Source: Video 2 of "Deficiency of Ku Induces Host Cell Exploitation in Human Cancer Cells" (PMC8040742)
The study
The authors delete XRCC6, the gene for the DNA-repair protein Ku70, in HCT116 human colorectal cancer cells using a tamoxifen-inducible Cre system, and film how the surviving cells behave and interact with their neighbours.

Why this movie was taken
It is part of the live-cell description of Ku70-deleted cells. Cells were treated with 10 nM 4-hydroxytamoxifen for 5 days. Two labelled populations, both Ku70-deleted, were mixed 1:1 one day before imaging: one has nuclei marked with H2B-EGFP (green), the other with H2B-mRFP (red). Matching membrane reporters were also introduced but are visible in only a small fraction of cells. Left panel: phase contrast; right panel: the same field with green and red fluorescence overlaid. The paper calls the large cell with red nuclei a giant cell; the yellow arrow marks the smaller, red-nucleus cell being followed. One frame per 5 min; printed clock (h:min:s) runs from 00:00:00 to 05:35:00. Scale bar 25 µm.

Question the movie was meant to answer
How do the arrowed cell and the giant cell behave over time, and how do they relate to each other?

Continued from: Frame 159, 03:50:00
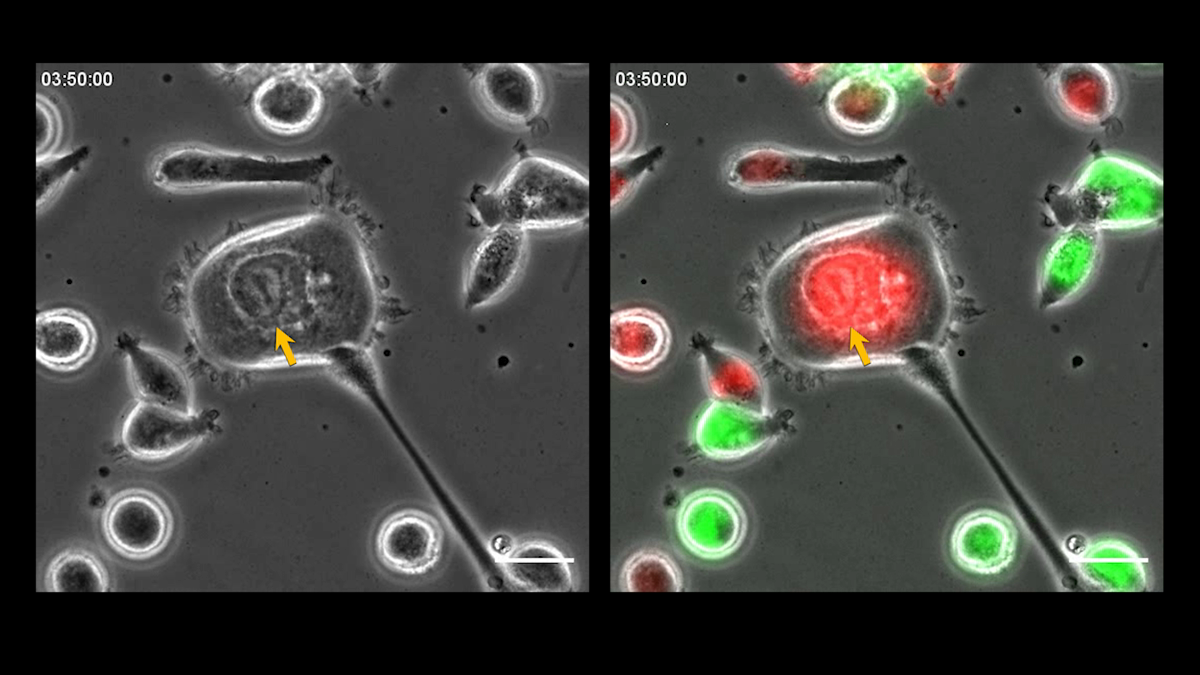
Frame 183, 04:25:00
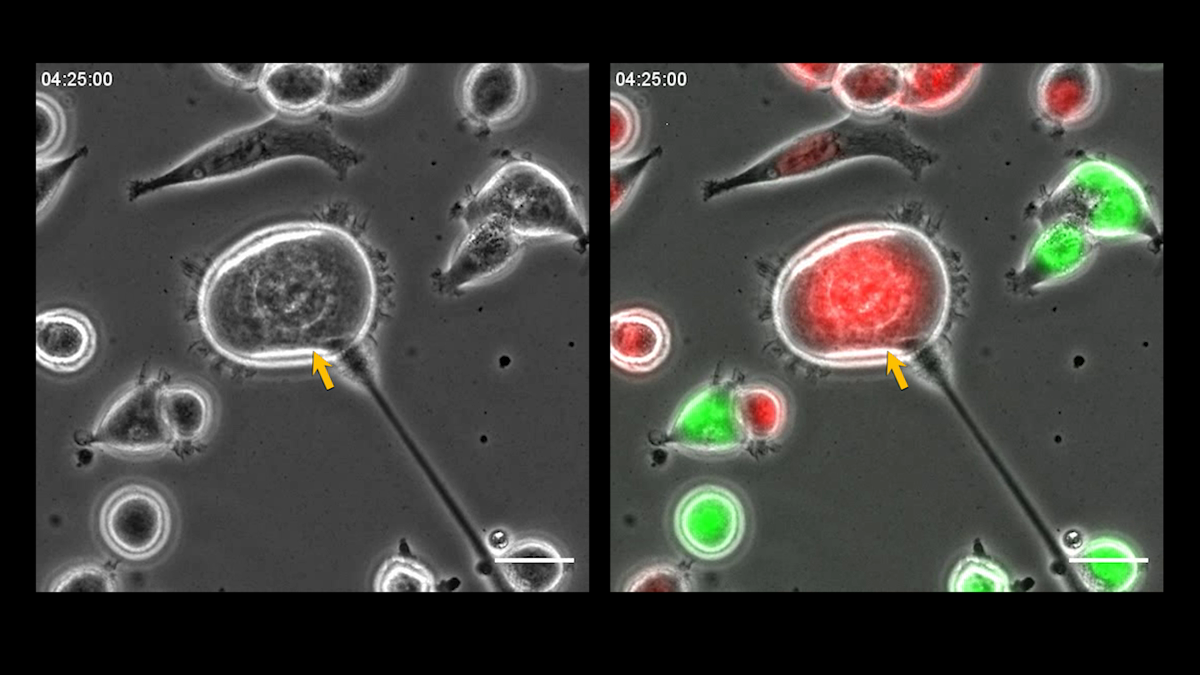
The arrowed cell first sharpens its boundary with the giant's nuclear lobes, then rounds into a more compact outline that gradually fades from view. By 240 to 245 minutes a thick, phase-bright, branching cleft separates its rounded body from the giant's other lobes, and a curved rim runs along its lower side. This suggests two tightly apposed surfaces under tension, or a fluid-filled gap. By 250 minutes the cleft breaks into granules and arcs, but by 255 to 260 minutes these resolve into a thin ring about 22 µm across with granules at its centre, so the cell has rounded up and not dispersed. At 265 minutes only broken arcs of this ring remain within one oval H2B-mRFP mass, and the small nucleus is no longer separable. Overlap is a likelier reason than fusion or digestion, since parts of the border persist.

The giant rounds from a cornered shape into a smooth oval with a thicker halo, so it is probably contracting and growing taller, which would stack the two nuclei and blur their borders. Its ruffles and the attached process persist.

The spindle above re-spreads with a broad front, whereas one H2B-mRFP neighbour quickly rounds up after 255 minutes, shifting around its H2B-EGFP partner.

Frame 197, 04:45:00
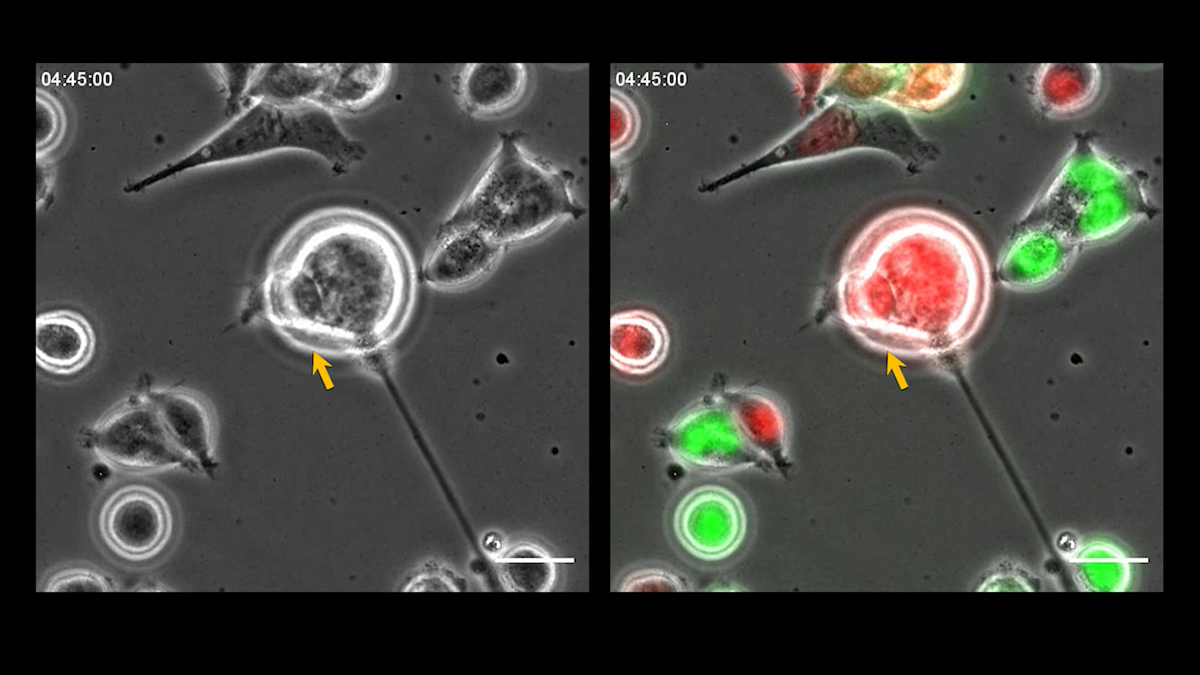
The giant abruptly contracts and pulls to one side, and the arrowed cell reappears as a probably separate body where it had been lying. Until 04:40 the giant stays oval while its halo thickens and its side ruffles thin, and a broken oval outline about 25 by 18 µm, probably the small cell, still lies inside it. Within the next five minutes the giant's near margin pulls in by roughly 20 µm, its chromatin shifts about 15 µm away and it rounds up, probably because adhesions give way under cortical myosin tension. Its H2B-mRFP chromatin stays broad, with no metaphase plate, so this does not look like mitotic entry.

A thin curved border now separates a lobe about 15 µm across, with its own H2B-mRFP signal, from the giant's main mass. The lobe lies within about 5 µm of where the oval outline was centred, as if the giant had slid off a cell that stayed put. This supports overlap rather than fusion or digestion, although a lobe of the giant itself is not excluded. A ragged foot beside it could be the small cell's protrusion or a remaining giant adhesion. Inside versus outside stays unresolved.

The giant keeps its attached process, and an extending H2B-EGFP neighbour reaches its rounded edge. The small H2B-mRFP cell that rounded earlier re-spreads, so that rounding was not death.

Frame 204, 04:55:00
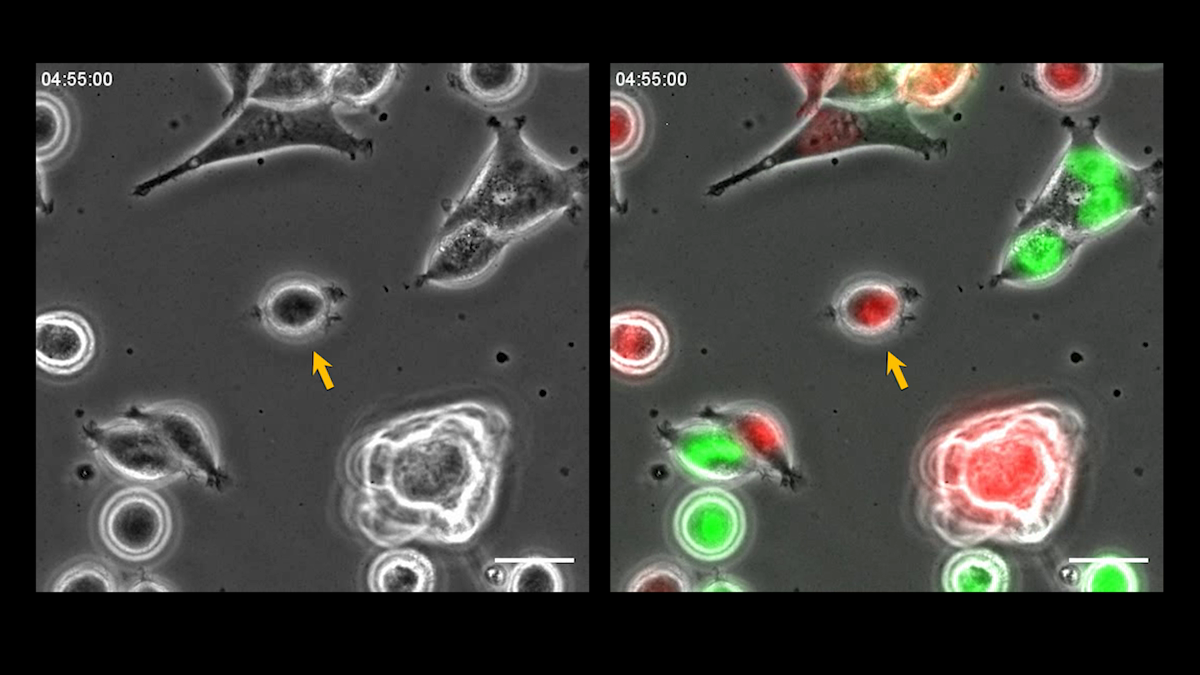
The arrowed cell separates from the giant intact, so the lobe seen at 04:45 was this cell and not part of the giant; fusion or digestion is now ruled out. By 04:50 it bulges from the giant's side as a rounded body with its own H2B-mRFP nucleus, joined at a narrow waist. Five minutes later it stands alone, about 20 µm wide, with ragged feet gripping the substrate on both sides.

The giant does most of the moving. At 04:50 its end of the attached process is already blurred, so it is probably lifting off the substrate, and by 04:55 it has jumped 55 to 60 µm along the line of that process, which shortens drastically. This is far too fast for crawling. Recoil of the stretched process once the giant's last adhesions failed is likely, perhaps helped by drift of the loosened cell. The giant arrives crumpled and lobed with its chromatin mass retained. The lobes could be folds of a detached cell or blebs of one starting to die, and nothing here marks death. Its contact with the H2B-EGFP neighbour breaks, leaving small fragments that may be torn membrane.

The small cell's staying within about 10 µm of its place while the giant leaves suggests it had its own substrate grip, favouring a position beneath or beside the giant, but release from a vacuole opening at its margin remains possible.

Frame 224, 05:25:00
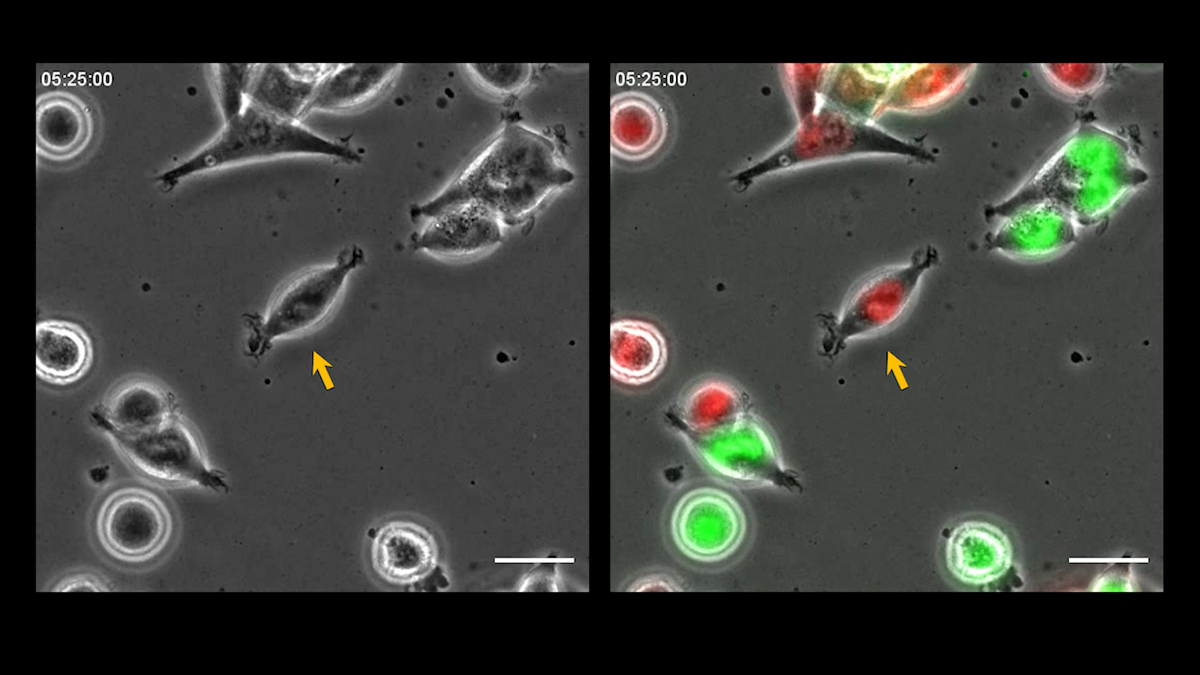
The arrowed cell is viable on its own. After leaving the giant it selects an axis and re-spreads into a bipolar spindle. At first it stays rounded while ragged feet appear at different points around it, three of them at 05:10, probably actin-rich protrusions competing for adhesion. By 05:15 two opposing feet dominate, and within ten minutes it lengthens to about 45 µm, drawing its intact H2B-mRFP nucleus into an oval along that axis. It shows no sign of death, but this does not settle whether it had been inside, since live cells are known to escape entotic vacuoles.

The giant slides another 35 µm or so by 05:00 and is essentially out of view by 05:15. Its strong defocus suggests it has rounded up off the substrate; drift after detachment may add to the recoil proposed earlier. Its fate is unknown.

The H2B-mRFP cell beside its H2B-EGFP partner rounds up again by 05:00, and the small H2B-EGFP cell near the arrowed cell withdraws its tail by 05:10, then re-spreads.

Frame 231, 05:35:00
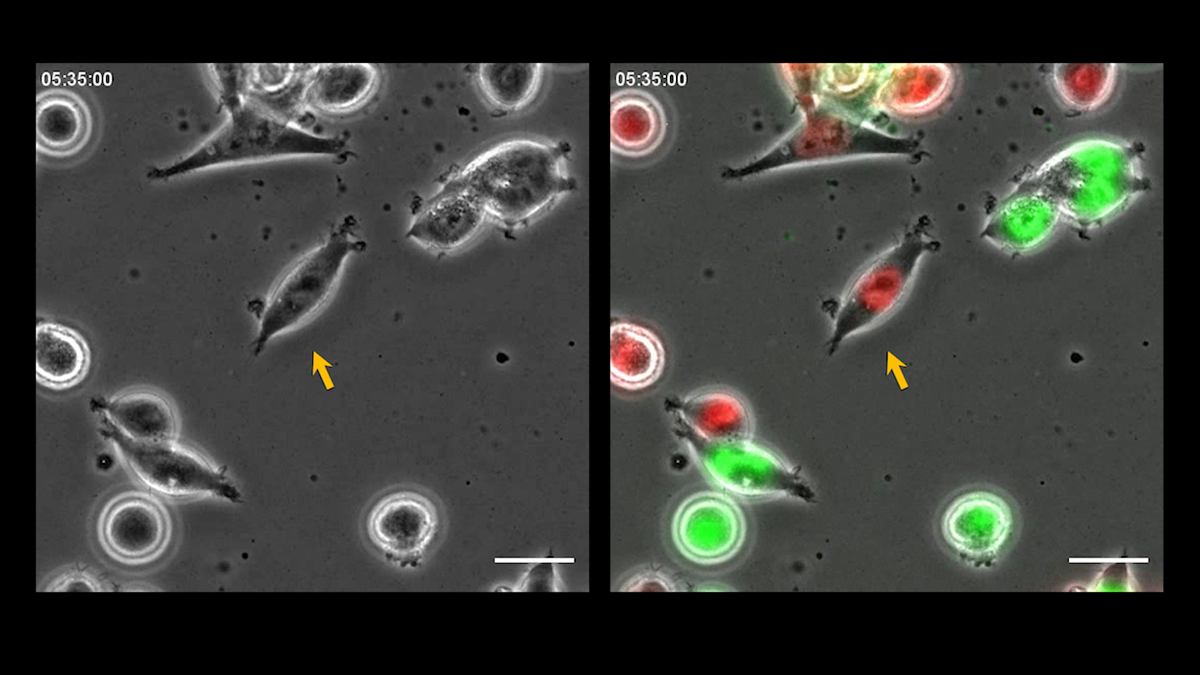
The arrowed cell stays alive and anchored after losing the giant, and now refines its spindle shape. It lengthens from about 47 to 51 µm while the ragged fan at its lower end collapses within five minutes into a narrow, pointed process. A small ruffle then stands out on that flank, while the opposite end keeps a broad, ragged foot. This probably reflects actin protrusion shifting between sites as weak adhesions are dropped. The H2B-mRFP nucleus, still oval with clear nucleoli, advances about 4 µm toward the broad foot in these ten minutes, so that end may be becoming the front and the tapered end a tail.

The two touching H2B-EGFP cells nearby pull in and smooth their margins, deepening the cleft between them, which fits cortical contraction. The spindle-shaped H2B-EGFP cell in the mixed pair lengthens beside its rounded H2B-mRFP partner.

The giant does not return, so its fate stays unknown. Overall, the small cell moved actively within the giant's outline for over four and a half hours, then left intact and viable. That fits escape of a live internalised cell, but a cell beneath or on the giant could look the same without a resolved vacuole membrane.

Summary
Ku70 loss compromises end joining and, in some human cells, telomeres. This may explain the giant's enlarged, lobed chromatin, although cell fusion could also produce it and no Ku70-positive cells are filmed for comparison. At 00:00 the giant is thinly spread, about 90 µm across, and a small H2B-mRFP cell lies within its outline, against its nuclei. For over four hours the small cell behaves as a live, motile body. It travels along one edge of the giant's nuclei and round to their far side by about 01:50, where it forms a nearly closed ring. By 02:20 it stretches into a two-ended shape, with one process apparently reaching the giant's free margin, then it rounds and works back to the near side by 03:50, probably through cycles of actin protrusion and myosin contraction. The giant meanwhile reduces its spread area and becomes oval by 04:25. By 04:45 it rounds up abruptly and pulls aside, and the small cell's border reappears. Between 04:50 and 04:55 they part: the giant jumps 55 to 60 µm along its attached process, probably by recoil, and leaves view by about 05:15. The small cell stays put and becomes a bipolar spindle about 50 µm long by 05:35.

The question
The movie answers this partly. It clearly shows that the arrowed cell is a separate living cell: it moves and reshapes within the giant's outline (00:00 to 04:25), separates with its nucleus intact (04:45 to 04:55), then spreads normally (05:25 to 05:35). The giant stays spread, then contracts, rounds and detaches. Digestion and completed fusion are ruled out, as is budding from the giant during filming. Whether the small cell was inside the giant is not resolved. The authors' caption calls the giant a host whose death released the cell, and live inner cells can indeed escape, in 12 to 18% of cases in two breast lines (PMC10907354). The ring at 01:40 to 01:50 and the late release fit that. The shifting borders, the process at the giant's margin at 02:20 and the small cell's staying in place as the giant left fit better with a cell beneath or on the giant. The giant crumples and detaches, but no marker shows that it died. Entry and origin were not filmed.

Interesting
First, the giant's chromatin yields to the small cell: by 01:25 H2B-mRFP ahead of it falls to about a third of its earlier level, while a neighbouring lobe is unchanged. The small cell may indent or push aside a soft nucleus, possibly adding DNA damage. I am fairly confident of the displacement, less so of damage. Confocal stacks with lamin and 53BP1 reporters would test both.

Second, the small cell stays near the giant's nuclei for hours, circling them, although it can crawl. A vacuole, adhesion or confinement beneath the thick nuclear region could hold it. That it stays is clear, but the cause is not, and the process at 02:20 suggests it may not be sealed in. Membrane labels of different colours in the two cells, with an external dye to test whether the space is sealed, would separate these.

Third, separation coincides with the giant's rounding and the sudden shortening of its attached process. Failed adhesion and stored tension, or early death of the giant, may free the small cell, or its exit may trigger the collapse. Timing favours rounding first, with low confidence at five-minute intervals. Faster imaging, laser-cutting the process, blocking myosin and a caspase or membrane-integrity reporter would test these.

